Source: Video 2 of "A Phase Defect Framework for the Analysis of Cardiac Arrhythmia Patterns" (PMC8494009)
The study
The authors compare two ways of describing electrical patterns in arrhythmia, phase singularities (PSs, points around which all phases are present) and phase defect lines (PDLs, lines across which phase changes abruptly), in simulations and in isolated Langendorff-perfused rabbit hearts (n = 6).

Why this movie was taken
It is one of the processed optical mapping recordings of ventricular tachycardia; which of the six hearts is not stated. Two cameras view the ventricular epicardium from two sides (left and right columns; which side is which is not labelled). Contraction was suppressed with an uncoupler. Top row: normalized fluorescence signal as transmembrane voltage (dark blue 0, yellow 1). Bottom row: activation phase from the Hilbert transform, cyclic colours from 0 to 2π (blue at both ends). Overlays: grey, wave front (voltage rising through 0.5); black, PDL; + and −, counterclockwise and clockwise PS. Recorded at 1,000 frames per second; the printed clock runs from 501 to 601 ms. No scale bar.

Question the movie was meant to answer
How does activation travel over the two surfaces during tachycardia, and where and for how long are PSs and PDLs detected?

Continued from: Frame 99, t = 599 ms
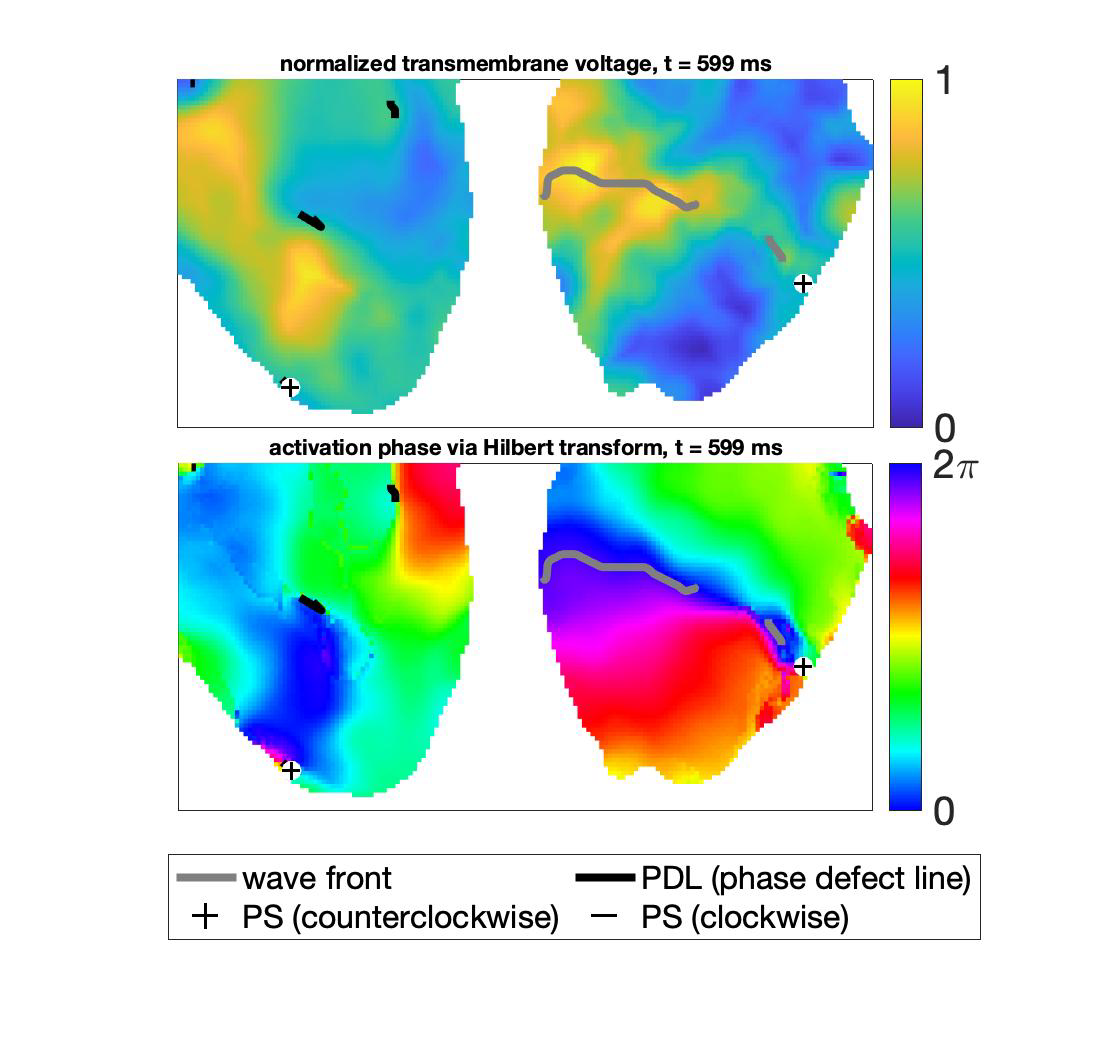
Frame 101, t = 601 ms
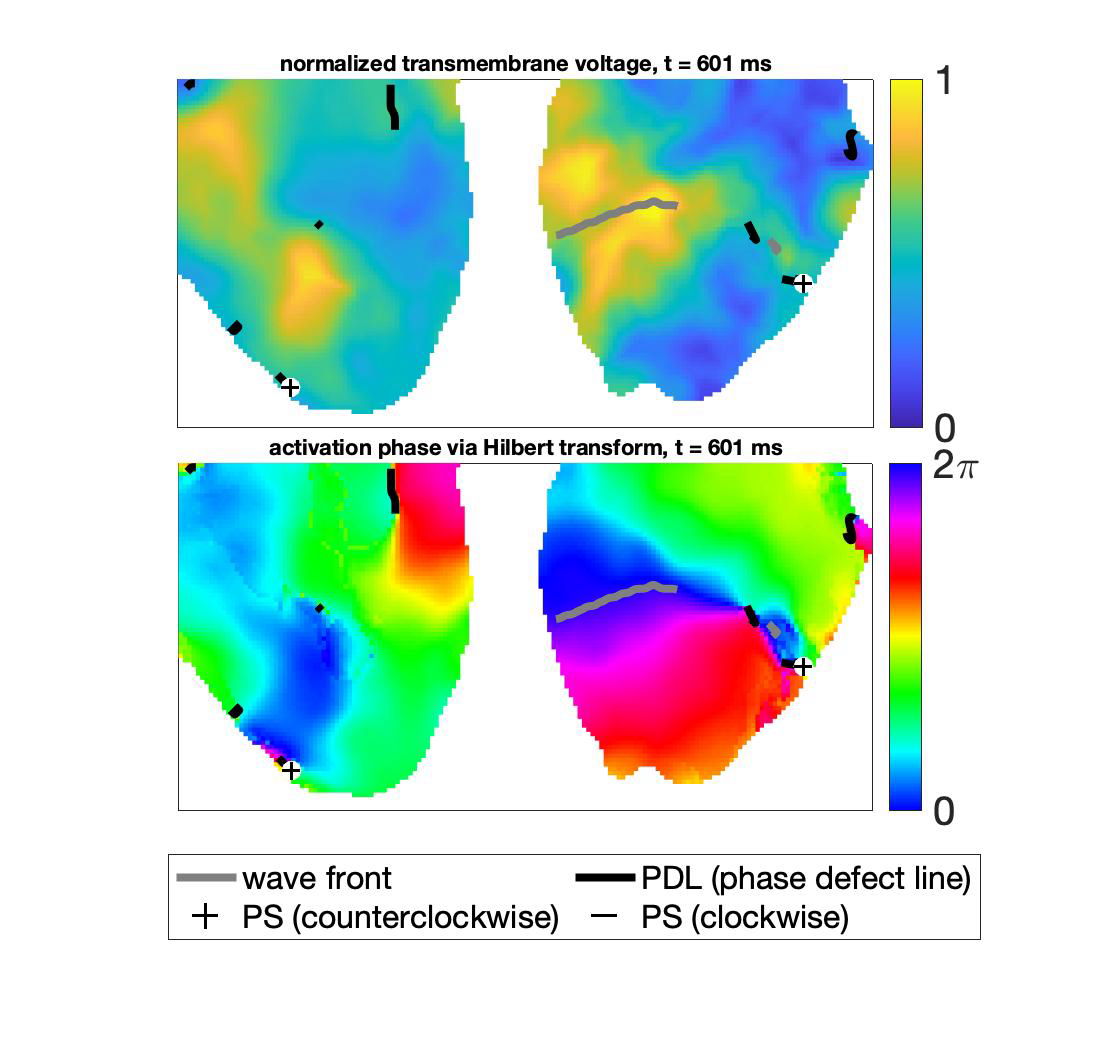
The ventricles end the recording partway into another cycle of about 44 ms. In the view with the paired pivots, the apical muscle repolarizes without a front, and the central PDL shrinks to a dot by 600 ms. Its flanking cells are becoming more alike in phase, so the phase step fades whether or not conduction has recovered. The far basal flank moves late in phase and its edge begins to depolarize, roughly on schedule for the next firing after 518 and 562 ms. The basal PDL lengthens beside it without a PS. If it marks block, the next wave may not spread inward as freely as last time, but the recording stops before that test.

In the other view, the front's flank end again swings apexward while its inner end barely advances. PDL fragments return beside the nearly fixed counterclockwise PS by 601 ms, so the line's loss was brief. Another PDL appears from 600 ms at the basal part of the same edge, between mid-cycle muscle inside and late-phase edge cells and without a PS. It recalls the short lines drawn near there until 536 ms, not the more apical line of 560 ms.

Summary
In these ventricles, each activation probably sets up the next: a wave travels through recovered muscle, fails against refractory cells, and returns once they recover. One view and the apical muscle of the other repeated about every 44 ms; mid-basal muscle in the latter waited about 60 ms.

In that view, an arm turned clockwise around a nearly fixed pivot. Flank and apical waves collided at 508, 553 and 597 ms. A basal patch was already rising before the first collision, and its activation spread to the far flank and down it (518–530 ms). In the next cycle a block line formed by 546 ms and the merged wave died against it by 561 ms. The base fired anyway (557–570 ms), probably through deeper or unseen muscle, now far flank first and mid-base second, the reverse of before. Its front then split around both line ends (571–581 ms), resembling a figure of eight, though the opposite flank rose almost in unison at 581–584 ms, so its source is uncertain. The third collision again ended at the line by 599 ms.

In the other view, an oblique front repeatedly swept apexward, turning counterclockwise around a nearly fixed site near the edge.

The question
The movie answers this partly. It clearly shows activation recurring, turning around localized sites and colliding (501, 525, 553, 581 ms). It cannot prove closed surface circuits, because muscle out of view and deeper layers remain unseen.

Neither marker always lasts longer. The clockwise pivot has a PS without a PDL at 525 ms and a PDL without a PS at 553 ms; its PS is drawn for most of 501–592 ms and not afterwards. Both PSs outlast most of the line at 581 ms, but the PDL persists alone from 595 ms, shrinking to a dot by 600–601 ms. In the other view, the counterclockwise PS is nearly continuous (missing at 580 and 588–589 ms) while its PDLs come and go, and edge PSs often flicker for 1–2 ms along steadier lines.

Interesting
First, 44 ms (about 23 Hz) is very short for rabbit ventricle: fibrillation in isolated rabbit hearts averaged 9 Hz with blebbistatin and 15 Hz without (PMC7264405). The two other recordings of this study repeat at nearly the same 44 ms on their clocks. Cells may be re-excited before full repolarization, or the clock may be mis-scaled. I am confident of the repeat on the printed clock, not of its cause. A simultaneous electrogram and checked sampling metadata would test this.

Second, block changed between cycles: mid-basal muscle fired at about 504 ms, then only at about 564 ms, while the far basal flank fired near 512, 557 and 599 ms. The block line separates these delayed cells from apical cells that kept to 44 ms. Beat-to-beat changes in recovery or deep input could explain this. Confidence is moderate, with barely two cycles recorded. Longer recordings with local repolarization maps and transmural electrodes could separate them.

Third, a flank strip in the other view depolarized ahead of the drawn front at 514, 553 and 599 ms. Drawn fronts lie near the voltage crest, trailing mid-voltage by about 9 ms in that view, so part of this lead is front detection; in the first cycle the strip's lead was longer, about 13 ms. The rest may reflect fast conduction along fibres or deeper activation mixed into the optical signal, which with one near-infrared dye came from up to nearly 5 mm deep in rabbit hearts (PMC4400155). The recurrence is clear; the mechanism is uncertain. Plunge electrodes, fibre imaging and independent upstroke timing could distinguish these.

